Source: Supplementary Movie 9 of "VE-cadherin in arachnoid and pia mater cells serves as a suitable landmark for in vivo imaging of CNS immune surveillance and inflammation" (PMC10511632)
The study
The authors use two-photon microscopy in living, anaesthetised female mice to image the membranes covering the brain and spinal cord (meninges), and ask where tracers and immune cells are relative to these layers.

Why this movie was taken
To follow T cells at the cervical spinal cord surface, through a surgical window, in a VE-cadherin-GFP knock-in mouse on day 7 after induction of CD8+ T-cell-mediated neuroinflammation (transferred OT-I T cells, then infection with an ovalbumin-expressing virus). Red: OT-I CD8+ T cells (tdTomato). Green: VE-cadherin-GFP at cell-cell junctions; per the caption, large outlined cells are pia mater, and the paper says GFP also marks blood vessel endothelium. Single panel, XY view, after a title card. White and blue circles were added by the authors to mark selected T cells; the colour encodes their assigned position relative to the pia. Scale bar 50 µm; the printed clock reads 20 min at the end. Methods give stacks every 20-120 s; this movie's interval is not stated.

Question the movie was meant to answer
Where are the T cells relative to the green-outlined cell layer, and how do they behave over time?

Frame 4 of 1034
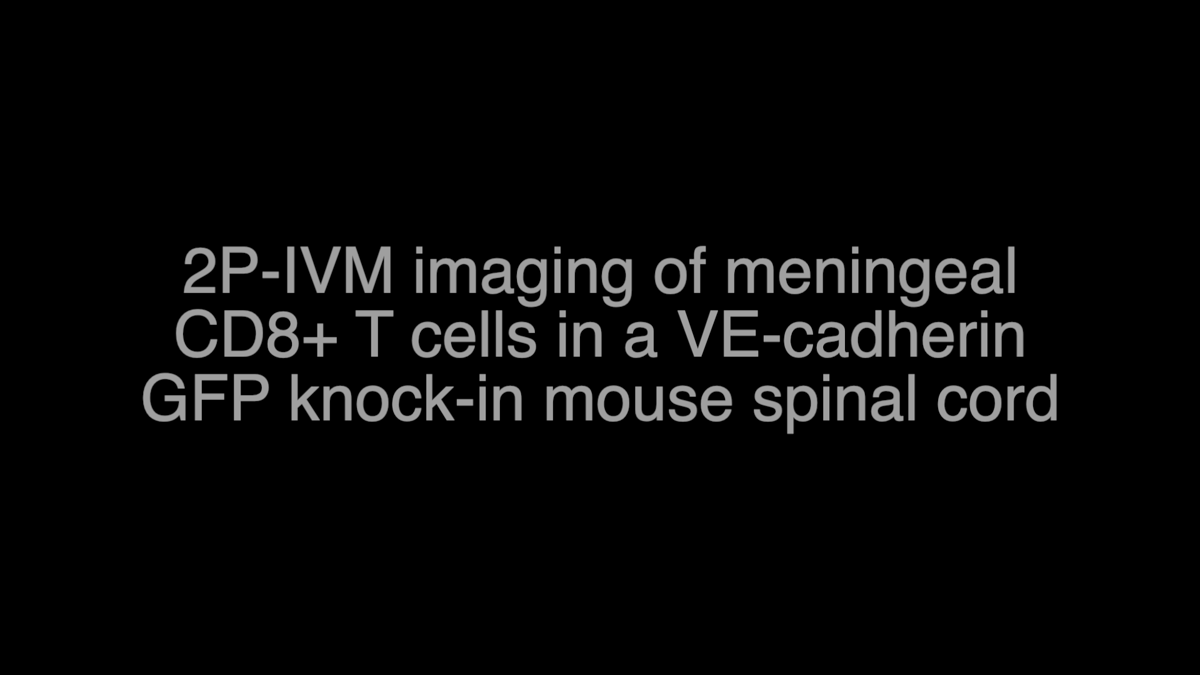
The spinal cord surface is wrapped by the pia mater, a thin cell sheet, beneath the cerebrospinal fluid of the subarachnoid space; arachnoid and dura lie outside. VE-cadherin is a calcium-dependent adhesion protein that joins neighbouring cells at adherens junctions. In this knock-in mouse its GFP fusion should outline both the large pial cells and the smaller endothelial cells lining vessels, so junction pattern can help separate the two.

The tdTomato-labelled cells are OT-I CD8+ T cells, whose receptor recognises an ovalbumin peptide on MHC class I. In general, such cells expand after infection, leave the blood through inflamed vessels and crawl by actin-driven movement, slowing or stopping where they adhere firmly or meet antigen. By day 7, effector cells would be expected at the meninges, and the pia may be a boundary between those in the fluid space and those nearer the cord tissue.

The experiment asks on which side of that layer the T cells lie, and whether they migrate, pause or cross it. A single XY view shows lateral movement better than depth, so the side must come largely from the z-stacks. This opening frame is only the title card, so the state of the T cells and pia cannot yet be judged.

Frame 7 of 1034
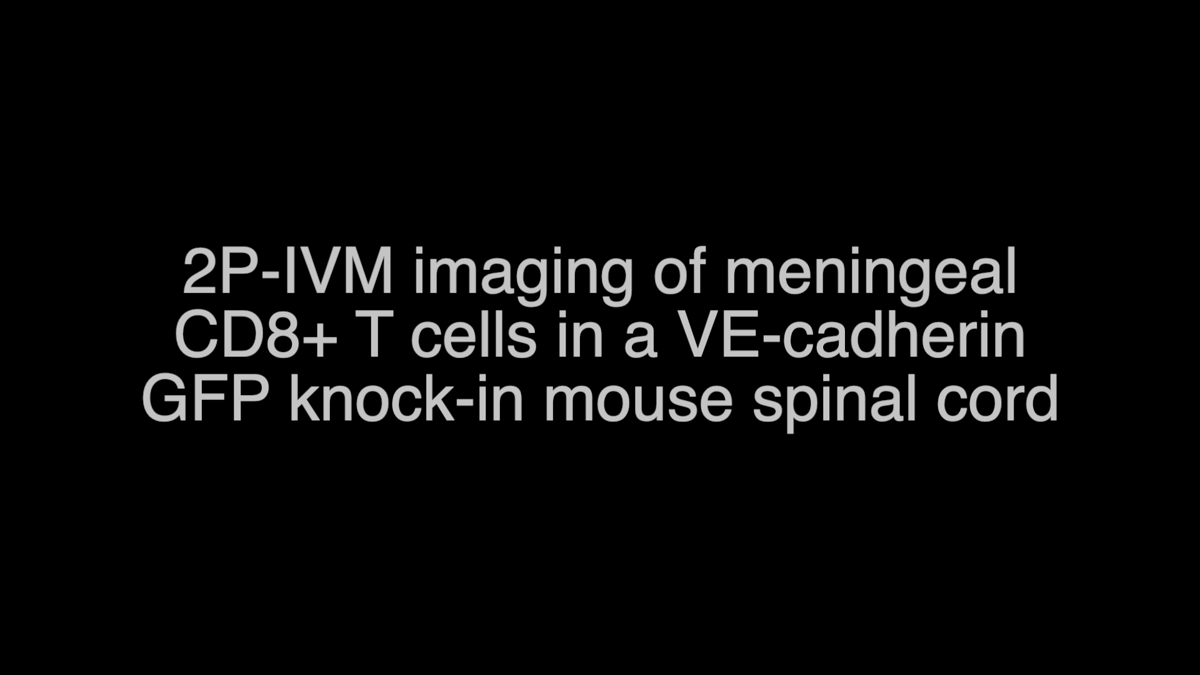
The T cells and the pia are still out of view: the title card is only fading in, so this interval carries no information about migration, adhesion or junctions, and no biological time can be read from it.

The title does call the T cells "meningeal", which is the authors' placement of them in the coverings of the cord and not yet something the movie has shown. That word leaves the main question open, because a meningeal T cell could lie in the fluid-filled subarachnoid space, on the pial surface, beneath the pia, or still inside a meningeal vessel. When tissue appears, the useful evidence will be whether a T cell keeps to the course of a VE-cadherin-outlined vessel or moves freely across the large pial outlines. Overlap with an outline in XY will not by itself show contact or crossing.

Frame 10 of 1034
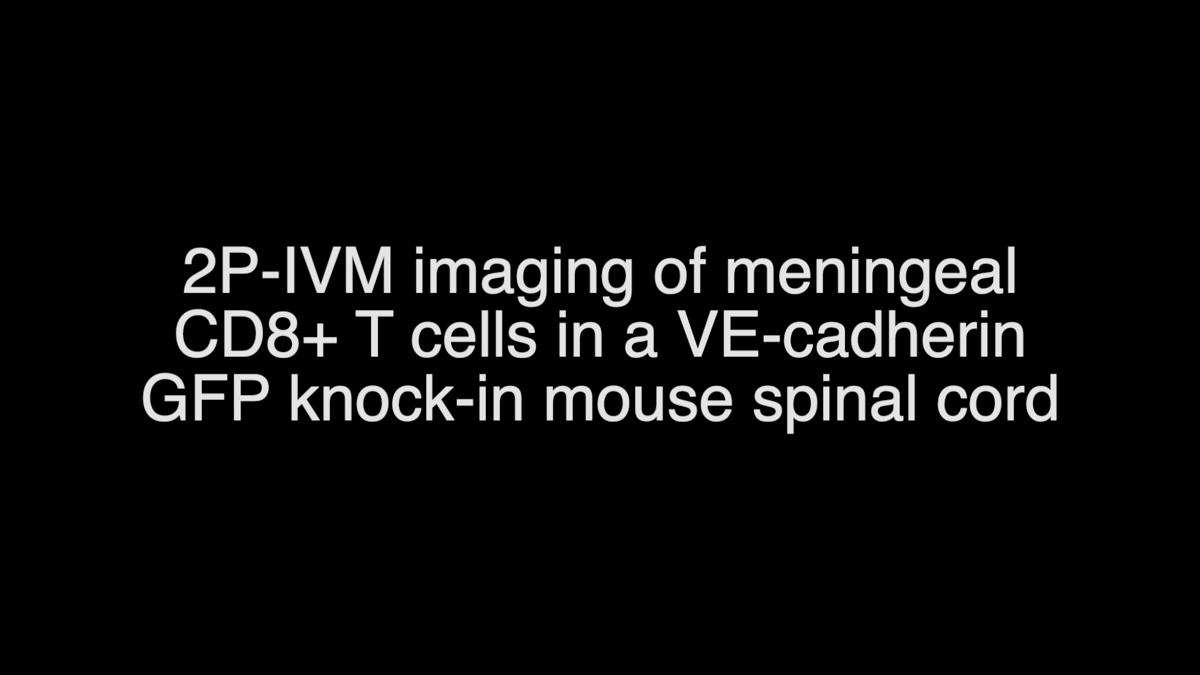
The T cells and pial cells are still not in view; only the title card has brightened, so this interval says nothing about T cell movement, adhesion or the state of the VE-cadherin junctions, and the 20-minute biological clock cannot be taken to have started.

One point from the title is worth holding for when tissue appears. The GFP is carried by a knock-in VE-cadherin, so the signal should report where the adhesion protein itself sits, at cell borders, and not fill the cell bodies. A T cell lying within a pial outline could therefore be above or below that cell's unlabelled body, while one lying over a border is only a candidate for contact with a junction. T cells can in general pass through endothelium either between cells or through a cell body, so a position away from a border would not rule out crossing.

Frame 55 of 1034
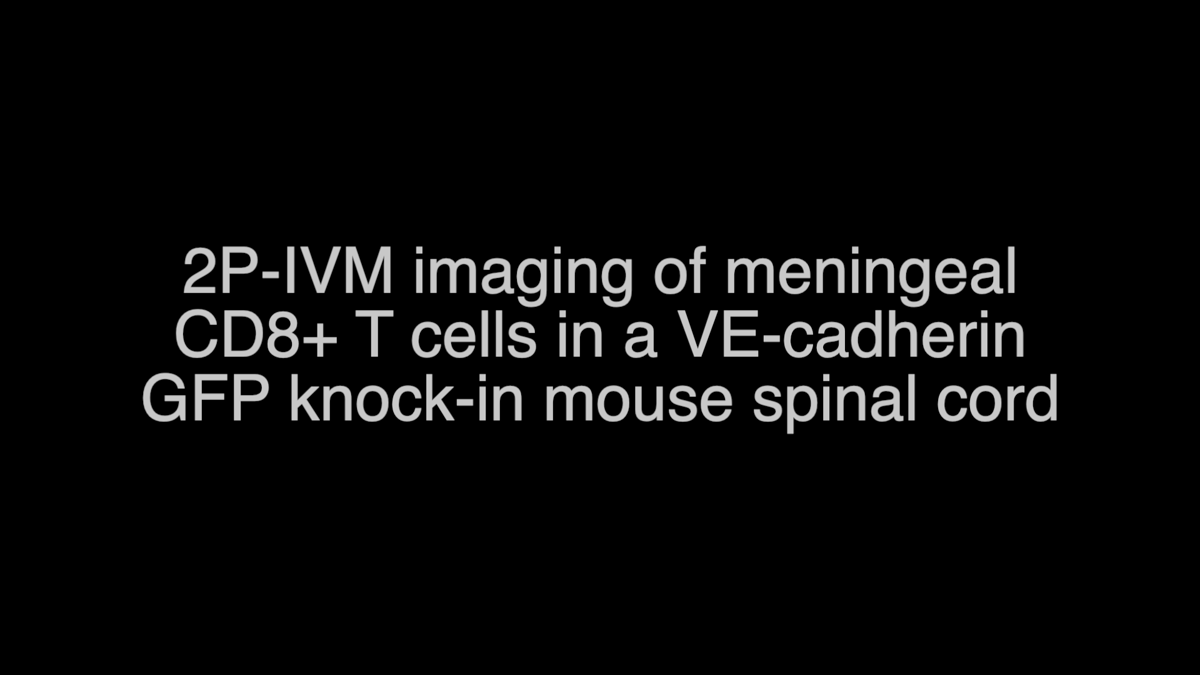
The T cells and pia remain unseen: the title card has reached full brightness and begun to fade, so this interval adds nothing about migration, adhesion or crossing.

When tissue appears, the VE-cadherin outlines can serve as a reference for T cell movement. The cord of a living mouse shifts with breathing and heartbeat, and such motion should carry T cells and junctions together, whereas a crawling T cell should change position relative to the borders around it. In other tissues, effector T cells commonly crawl at several micrometres per minute, so over 20 minutes a motile cell could travel tens of micrometres or more, while a firmly adherent or antigen-engaged cell would stay near one site, perhaps still changing shape. Staying in place would not by itself tell those two causes apart.

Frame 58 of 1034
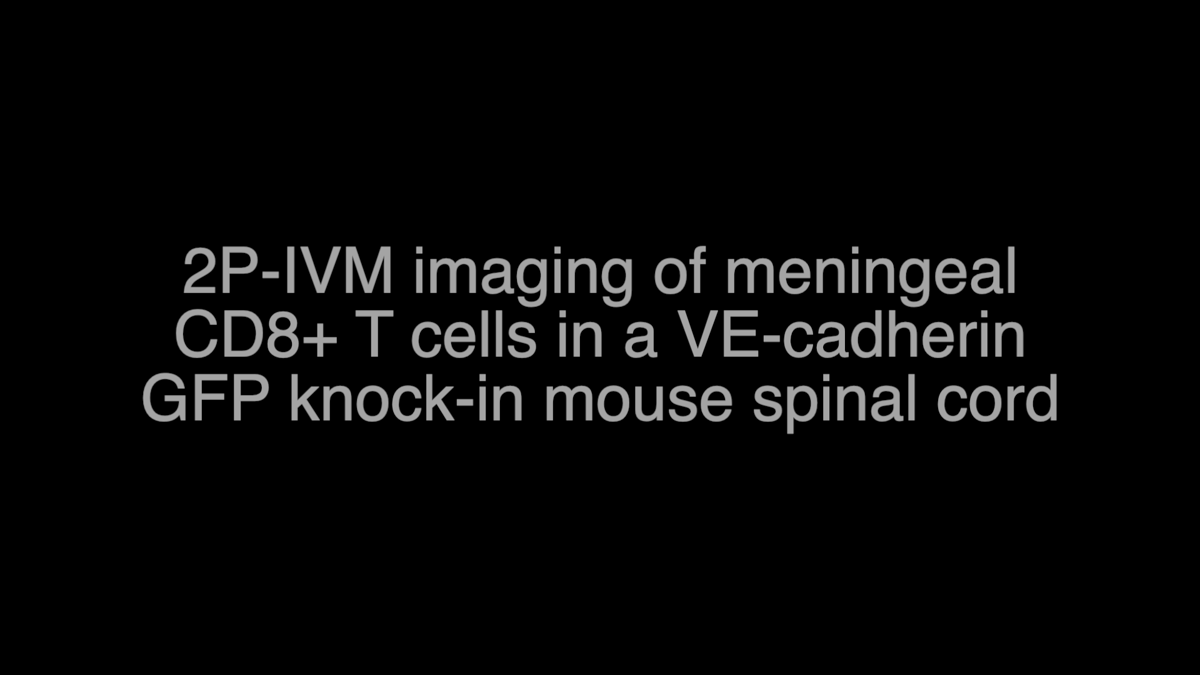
The T cells and pial cells are still out of view. Only the title card has dimmed further, so this interval shows nothing about migration, adhesion or crossing of the pia.

One caution applies to the antigen-engaged arrest raised earlier. OT-I cells halt on antigen only where a cell presents the ovalbumin peptide on MHC class I, and the background names the virus as the ovalbumin source without saying whether the meninges or cord of this mouse display it. If T cells later stay in place, integrin-mediated adhesion, confinement between tissue layers and antigen recognition would all remain possible, and neither label reports T cell receptor signalling.

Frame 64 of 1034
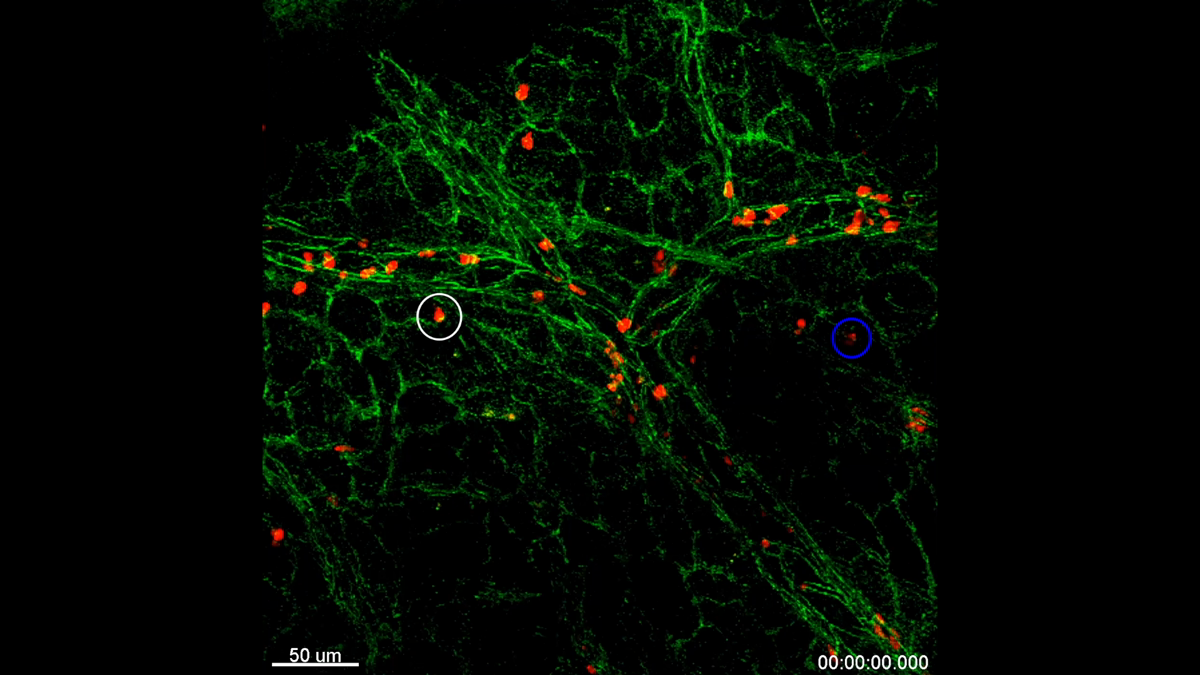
The OT-I CD8+ T cells have reached the cord surface by day 7, and many are gathered along its vessels. VE-cadherin-GFP separates two junction patterns: long, closely spaced parallel lines, where narrow endothelial cells align along branching vessels, and broader rounded or polygonal outlines, tens of micrometres across, that fit pial cells. T cells sit in groups along the vessels and near their meeting point, while fewer lie singly over the pial mesh.

This clustering would fit T cells adhering to inflamed endothelium or collecting just outside it after leaving the blood; XY overlap cannot distinguish lumen, wall and perivascular space. Of the two cells the authors marked, one is bright and lies beside a vessel; the other is faint, in an area of sparse junction signal. It may be deeper, where scattering weakens fluorescence, or only partly within the stack, so brightness alone cannot assign its side of the pia. The clock reads zero, so motility and crossing cannot yet be judged.

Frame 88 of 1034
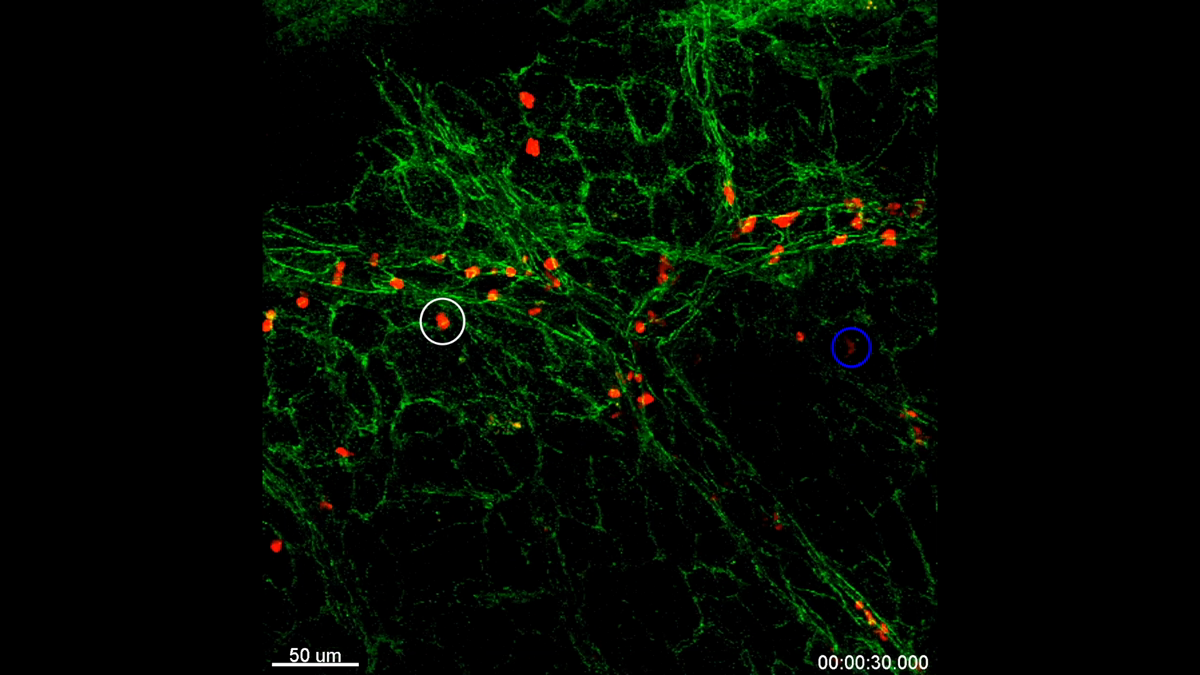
The OT-I cells split into two behaviours within the first 30 seconds. Those along the vessels rearrange: the groups in both horizontal limbs and below the branch point adopt new spacings, and several cells cannot be matched to earlier ones. This argues against firm arrest for many of them and fits crawling along the endothelium, or exchange with cells carried in blood, although perivascular migration remains possible. A single 30-second step is too coarse to follow individuals or measure speeds.

The T cells over the pial mesh largely hold their places. Both circled cells, the pair above the vessels and several scattered cells shift only about 3–6 µm, roughly with the surrounding tissue, so this is mostly cord motion. The white-circled cell looks rounder, and the blue-circled one fainter and more irregular. Some pial outlines sharpen while others fade, suggesting a small depth change as the cord moved; neither brightness nor junction remodelling can be inferred, and no crossing is shown.

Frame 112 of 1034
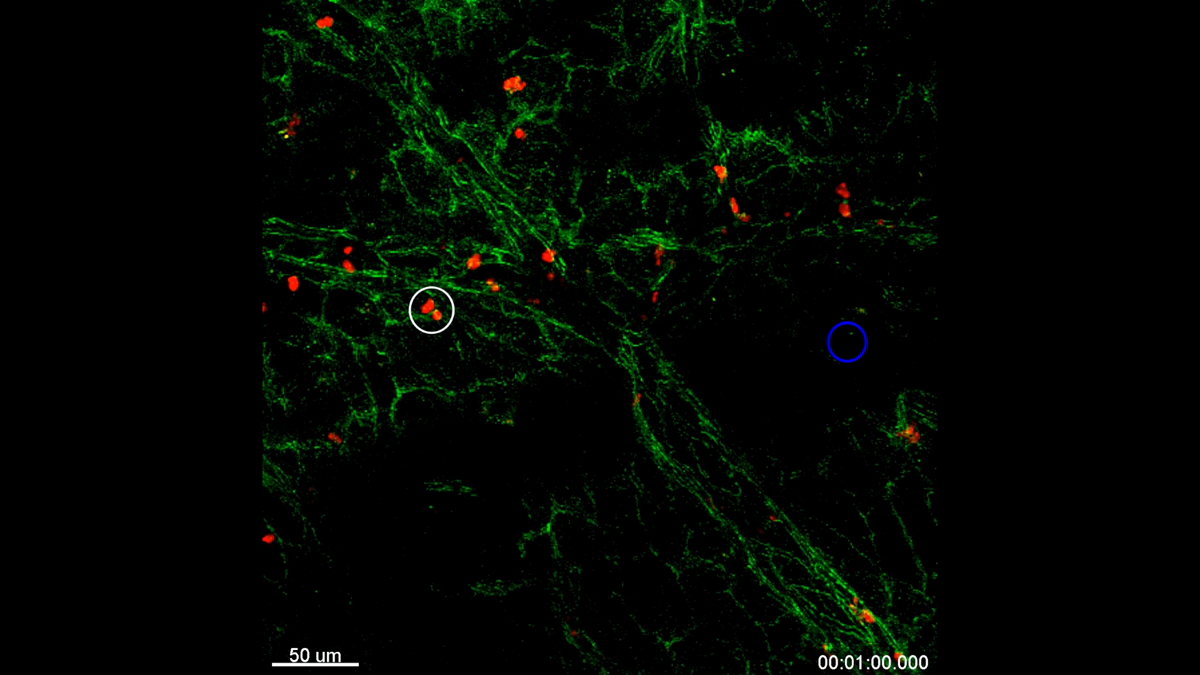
The cord itself probably moved in depth and sideways here, so most of the apparent T cell loss should not be read as migration. Scattered T cells, including the upper pair and the white-circled cell, shift together by about 10–12 µm. At the same time, pial outlines fade over broad areas while endothelial junctions of the diagonal vessel become clearer. VE-cadherin adhesions across so much tissue are unlikely to dismantle in 30 seconds; a different level of the tissue is probably being sampled.

T cells thin out along the right vessel limb and below the branch point where junction signal also weakens, so detachment into blood cannot be concluded. This weakens my earlier argument against firm arrest, since depth changes could explain some of that rearrangement. The white-circled T cell now appears as two touching bodies, either one constricted cell or a newly visible neighbour. The blue-circled cell is no longer detectable and may lie outside the sampled depth; pial crossing is not shown.

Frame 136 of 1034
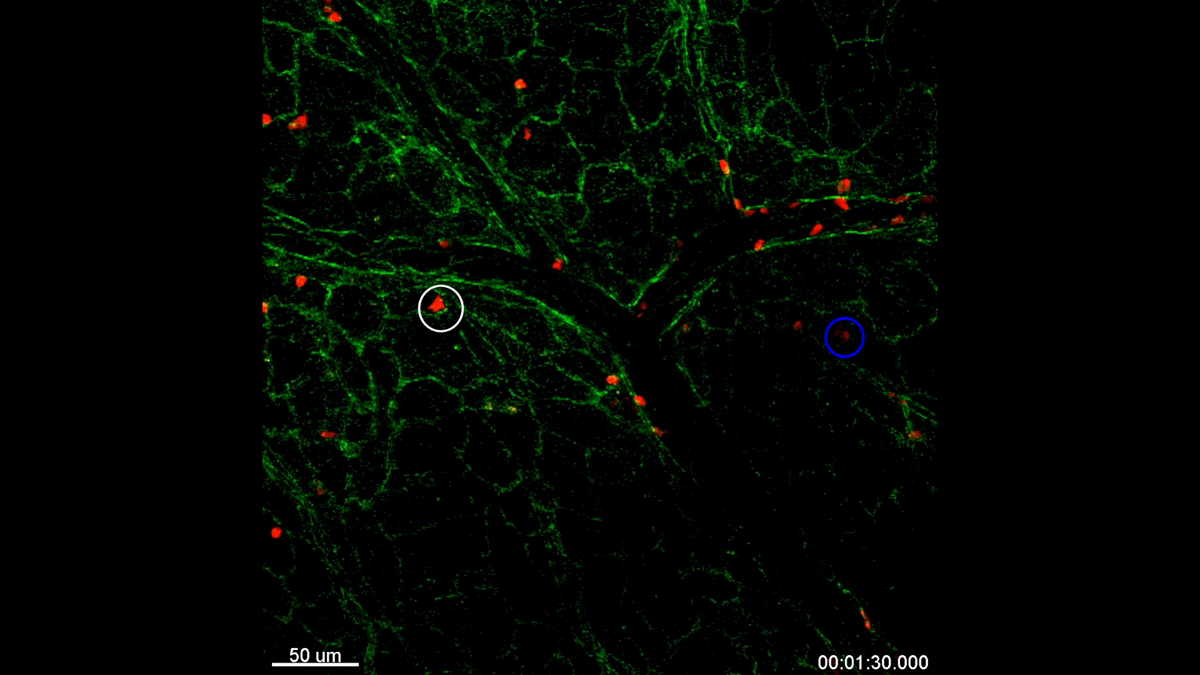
The cord probably shifted back in depth, so the sampled level now passes through the vessels. The endothelium of the right limb shows as two junction lines flanking a dark, lumen-like space, whereas the lower diagonal vessel, whose wall had been seen face-on, has mostly dropped out. Large pial outlines return across much of the field within 30 seconds, which supports the view that their junctions had never dismantled.

OT-I cells reappear along both borders of the right limb, with few in its centre. That fits cells adhering to the inner wall or held just outside it, but the side of the endothelium remains unresolved. Scattered T cells away from the vessels, including the upper pair, shift only about 3–6 µm, largely together, so they show little independent migration.

The blue-circled T cell is faintly visible again, making departure an unnecessary explanation for its disappearance. The white-circled T cell is now one angular body: the second lobe may have been retracted, or a neighbour may have left the sampled depth. No pial crossing is shown.

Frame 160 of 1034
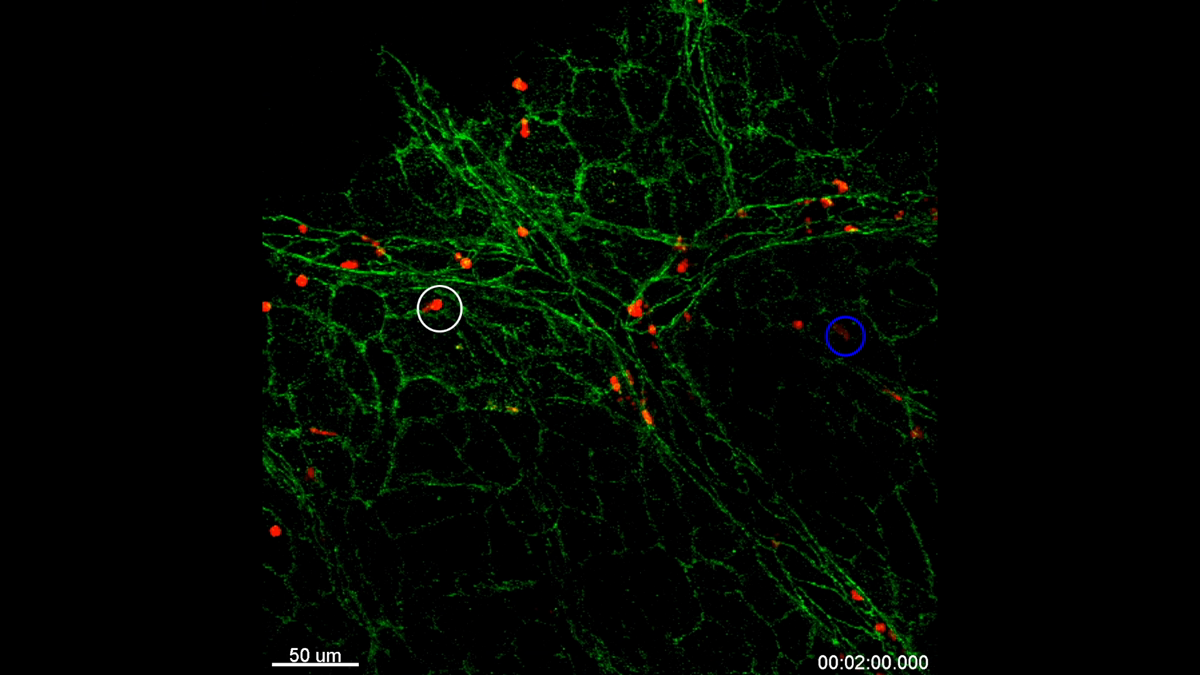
The endothelium of the vessels now comes into view face-on, again probably because the cord moved in depth: the dark lumen-like gaps are crossed by a mesh of slender cells aligned with each vessel, and tissue beyond the upper left of the diagonal vessel drops out altogether. Walls do not build such junctions in 30 seconds.

OT-I cells now overlie this mesh in the left limb and at the branch point, so they are probably distributed around the vessel wall. The edge-only pattern noted earlier partly reflected the level sampled, and the side of the endothelium is still unresolved.

Away from the vessels, several T cells hold within 1–2 µm, making shape changes easier to trust. The white-circled cell stays in place but is now a rounded body with a short process, which favours a single, anchored T cell reshaping itself. A lower-left cell also looks elongated. The blue-circled cell remains faint and diffuse. No crossing is shown.

